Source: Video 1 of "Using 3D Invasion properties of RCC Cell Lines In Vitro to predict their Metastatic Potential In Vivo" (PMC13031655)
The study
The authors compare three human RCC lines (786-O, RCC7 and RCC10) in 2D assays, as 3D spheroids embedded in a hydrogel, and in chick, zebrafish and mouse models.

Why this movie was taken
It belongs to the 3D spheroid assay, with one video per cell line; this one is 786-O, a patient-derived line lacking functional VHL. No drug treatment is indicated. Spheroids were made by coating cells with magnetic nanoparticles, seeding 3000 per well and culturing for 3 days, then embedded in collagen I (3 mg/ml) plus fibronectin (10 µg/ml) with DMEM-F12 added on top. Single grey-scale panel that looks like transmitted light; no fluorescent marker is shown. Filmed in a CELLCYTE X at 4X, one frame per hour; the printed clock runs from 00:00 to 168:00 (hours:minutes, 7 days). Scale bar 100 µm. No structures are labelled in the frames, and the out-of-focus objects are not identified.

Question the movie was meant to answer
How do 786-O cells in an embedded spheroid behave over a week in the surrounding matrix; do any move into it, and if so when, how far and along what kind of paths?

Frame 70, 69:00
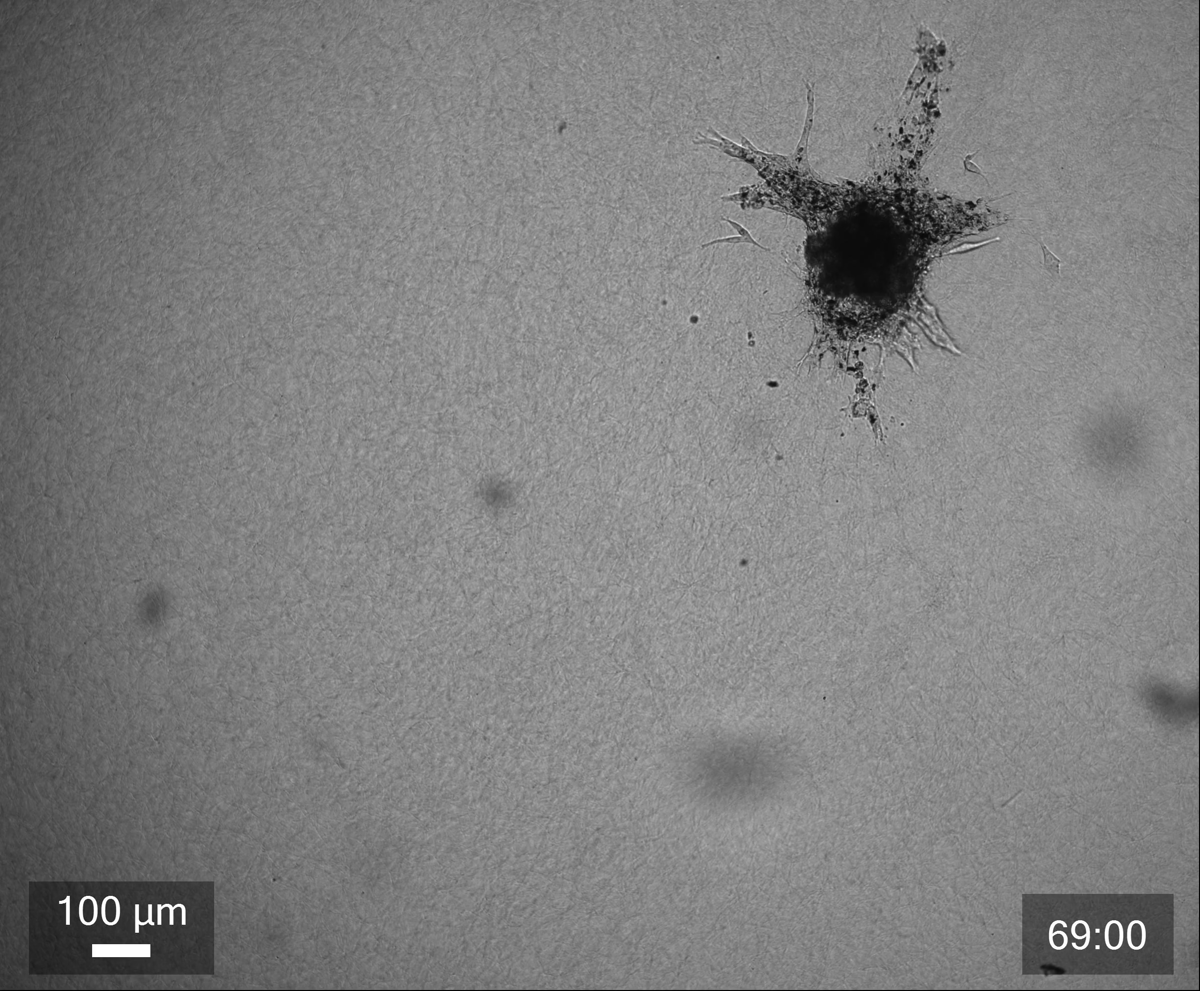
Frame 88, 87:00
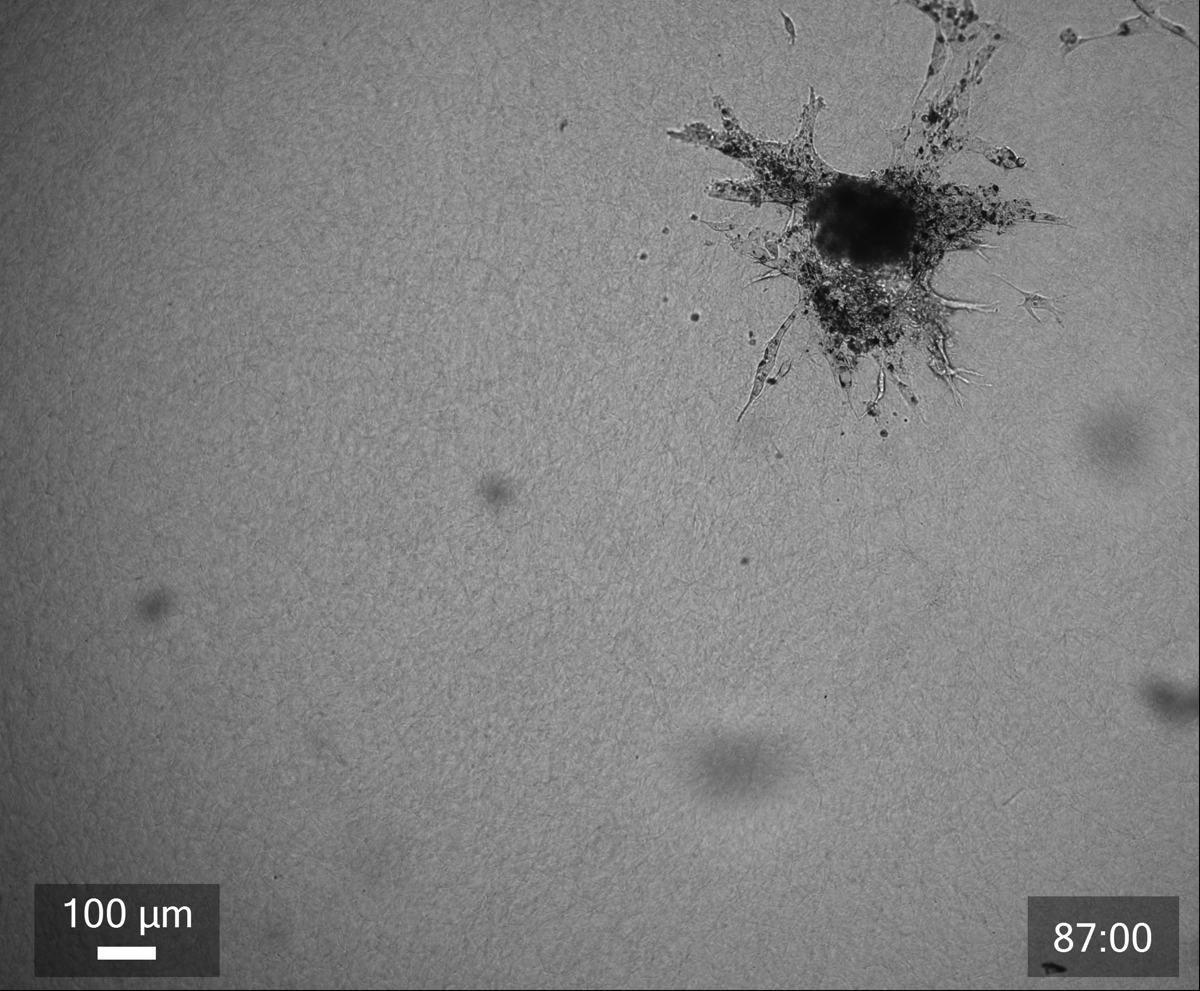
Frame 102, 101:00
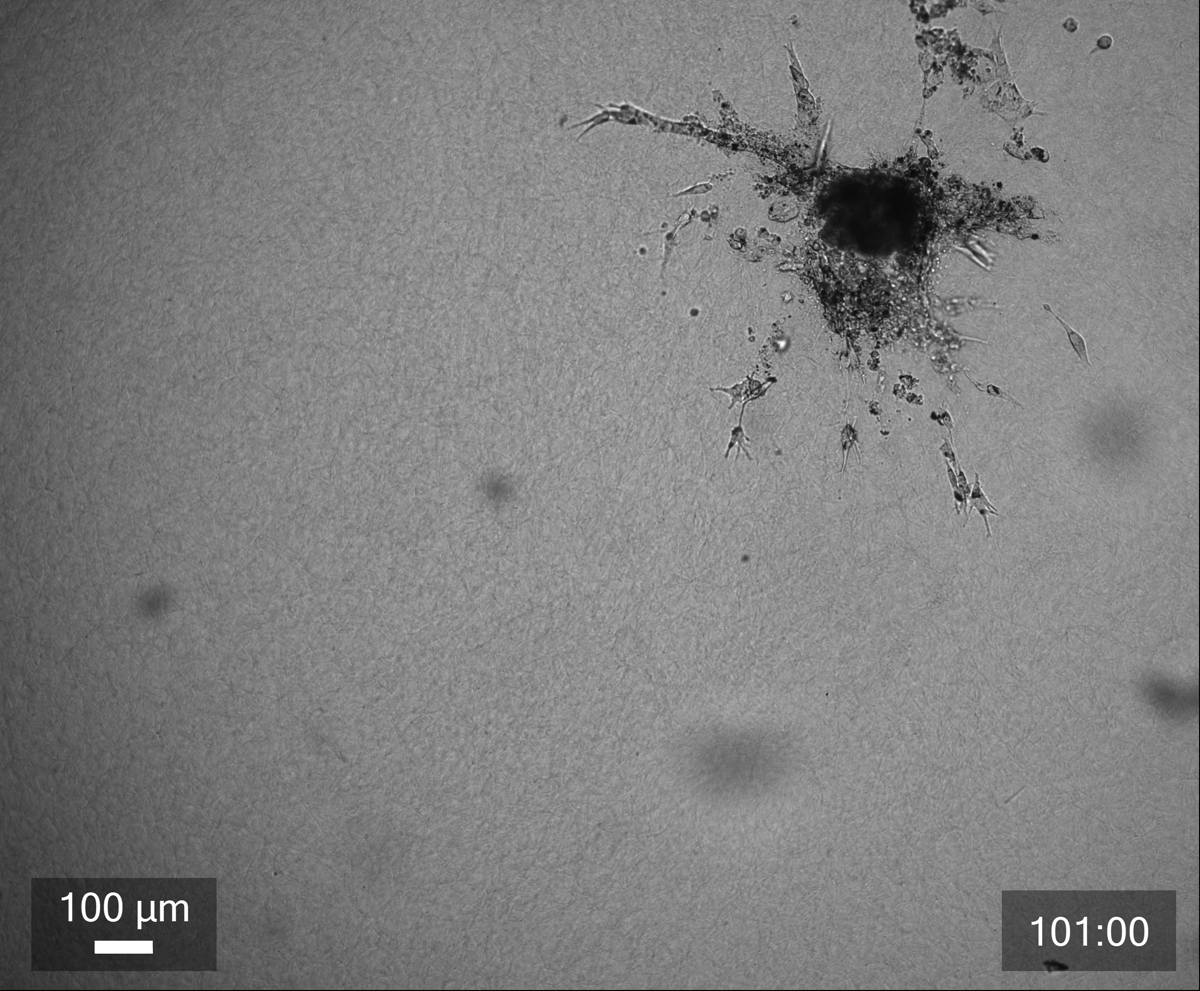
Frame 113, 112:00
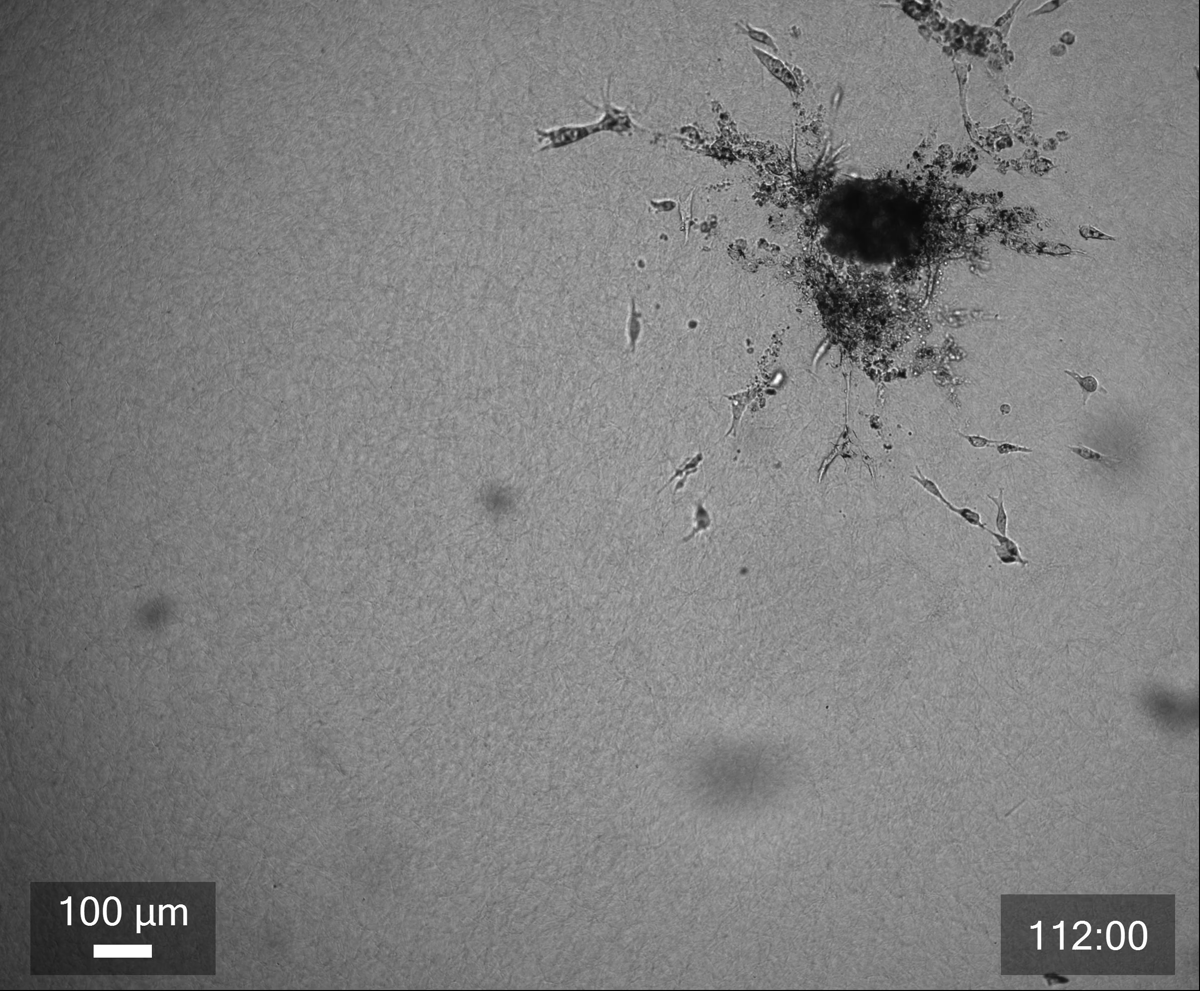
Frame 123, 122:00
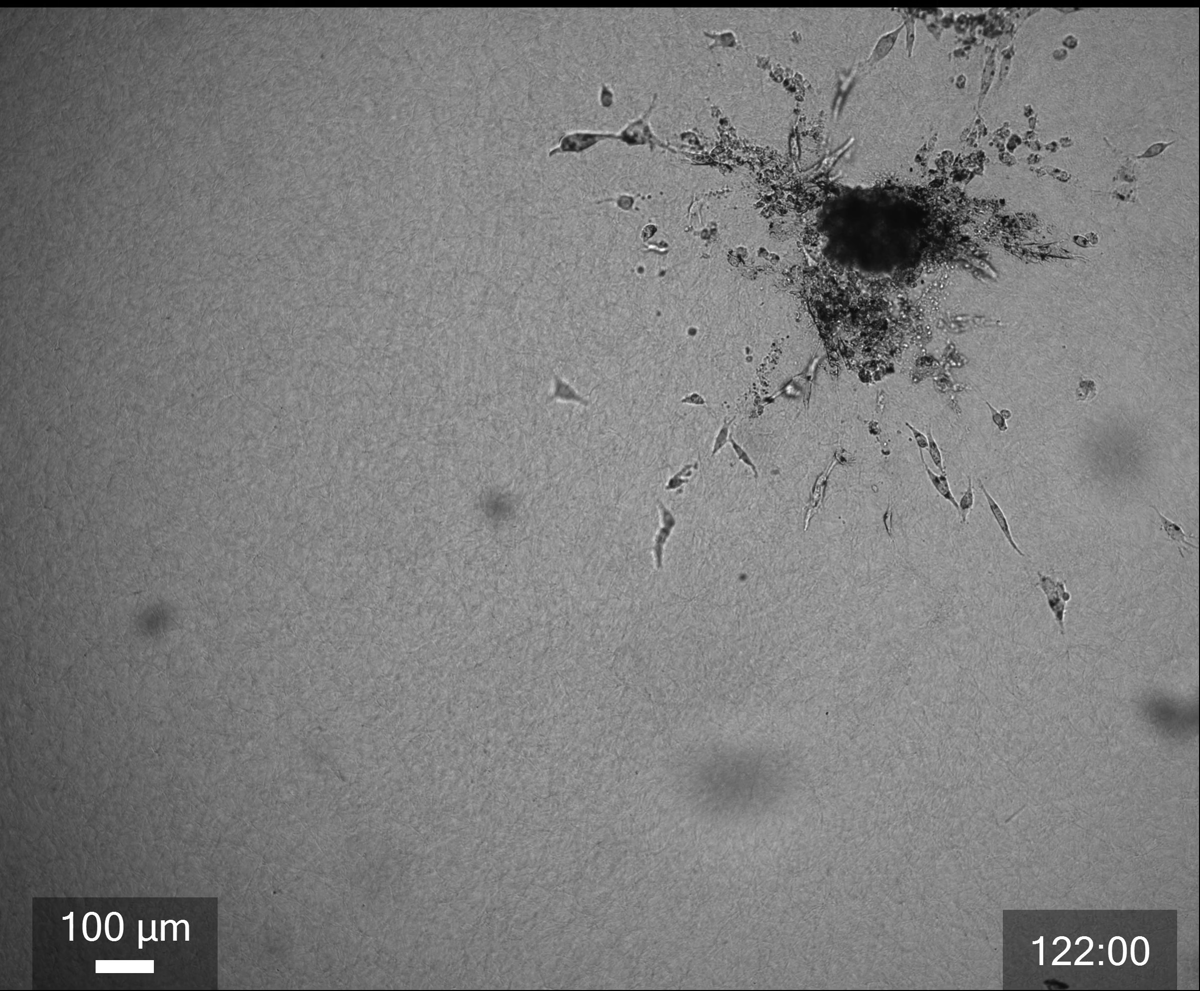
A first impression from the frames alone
A whole fan of invading prongs turns into immobile, bubbly, prong-shaped traces, suggesting regional death rather than dispersal. Seen: from about 76:00 to 86:00 this flank carries many smooth, parallel spindle prongs. Between about 87:00 and 100:00 most are replaced by feathery patches of small translucent beads that keep roughly the prongs' layout, and these hardly move up to 168:00. The notes describe single beaded remnants, not a collective change on one flank. It overlaps in time with strand break-up and rounding on the left flank and the top route. Established: dying adherent cells can bleb and fragment in place. Inference: the switch from strands to single cells near 90:00 may partly be a wave of death, for example from nutrient depletion, acidification or toxic core contents, that removes links and leaves survivors isolated. Shedding of vesicles or matrix-bound membrane by cells that left is an alternative.

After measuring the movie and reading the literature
Some invading kidney cancer cells collapse in place
On one side of a 786-O tumour ball, a fan of roughly 8-12 cell tips pushing into the gel was lost between about 83 and 92 h, and the 5 pieces that could be followed hour by hour (at least 3 cells) turned into still, pale remains on the spot, which looks like death but was not tested with a dye.

No dye or z-stack exists for this movie, so death is read from shape, not shown.

A fan of roughly 8-12 bright spindle tips points into the collagen from the lower-right flank at frames 76-84. It is lost in two steps. Most tips shorten or merge into a granular base between frames 84 and 88; their fate cannot be told. Five objects, at least three cells, could then be followed hour by hour, and 5 of 5 end as pale or beaded remains on the spot by frame 93. A branched body rounds at frame 90 and is a ghost at 91. Its two cut-off forks vanish at 92 and 93. A double spindle loses its rear, then at 92 is only an outline; its bright pixels go 63, 42, 0. The two forks and the doublet are the cleanest, because they were detached and no displaced body is seen. The branched body is less secure, since an untraced spindle emerges over its remains and walks out by frame 104.

Several measurements limit this. The forks' remains are stable at once (hourly correlation mostly 0.86-0.97), but the other three sites match frame 108 poorly at first (0.19-0.35) and are altered by passing cells. By frame 168 all five match only 0.20-0.54, probably from focus drift. The map against final frames disagreed with the hourly views and was set aside.

It is not one flank alone. The moving fraction in the fan falls from 0.87 to 0.44 by frame 93, rebounds to 0.60, and is near zero by 111; 7 of 8 sectors fall by about 40% or more by frame 120, the lower left hardly. Two further prongs collapse on the right at frames 103-109. Stillness elsewhere need not be death.

Repeats are thin: 1 of 4 other movies, RCC7, has at least 4 single-cell collapses but no freeze. RCC10 keeps gaining motion. Neither of 2 other 786-O movies shows it, and both end at 90 h.

The source paper shows red, dead-stained patches in 786-O at day 7 and a late flattening of its distance curve, but says invading cells survived and was not found to report the collapse. The nearest opened paper, PMC12528690, describes apoptotic cells leaving fixed, beaded footprints, including in 3D matrix; only setting and timing remain new. Methods passages mention no medium renewal, but cause, kind of death, and any role in turning strands into single cells are untested. The deciding test is a death dye through 72-120 h, with and without fresh medium.

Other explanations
1) Cells walked off and left membrane tracks (about 10% for the forks and doublet, about 25% for the branched body). For: a dark spindle emerges over the body's remains at frames 92-104, and on the left a living cell separates beside a row of beads, so beads alone do not prove death. Against: forks and doublet were already detached and no displaced body is seen. A multipolar cell also leaves this flank from frame 83, but it starts above the fan and was not traced to a prong, so 0 fan prongs were seen walking away.
2) Retraction into the core: about 40% for the unresolved tips lost at frames 84-88; under 5% for detached objects.
3) Focus or movement in z: about 5-10%. Neighbours and fibres stay visible, but focus varies between frames (background dip).
4) A wave confined to one flank: about 10%; 7 of 8 sectors quieten.
5) Death causes the switch from strands to single cells: about 15%. For: cut-off forks. Against: single cells leave before frame 88, and RCC7 sheds single cells early. Not tested.

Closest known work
PMC12528690 (opened, passages) is nearest: apoptotic adherent cells retract and leave a membrane footprint inside the old cell boundary that rounds into vesicles about 2 um across, on collagen, fibronectin and in a 3D matrix. Same: cell-shaped beaded remains fixed to the matrix. Differs: induced apoptosis shown with dyes, not untreated renal cancer cells invading from a spheroid. Left as new: only the setting and the approximate timing in one 786-O spheroid.
PMC13031655 (source, opened): endpoint red stain in the 786-O invasion field, no time course.
Not opened, abstracts only: PMC10119213 (survival in the invasion zone after irradiation), PMC6109049 and PMC5304230 (what sets single or collective spread). Searches for spontaneous death in invading strands gave no direct match; few searches, so weak evidence.

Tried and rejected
Freeze-time map against the final frames: put the fan's freeze at frames 116-124 and only 2% of it frozen by 104, which contradicts the hourly frames; late focus change is the likely reason, not proven. Replaced by 4-h change per sector. First cross-movie script returned nothing; replaced by a check, where values differ with focus and texture between movies, so only trends are used. Bright-pixel counts useful for 1 of 5 boxes. Earlier wording that a fan cell walked away was dropped: neither walking cell was traced to a fan prong. The RCC7 beaded sheet was not counted because its mass keeps moving.

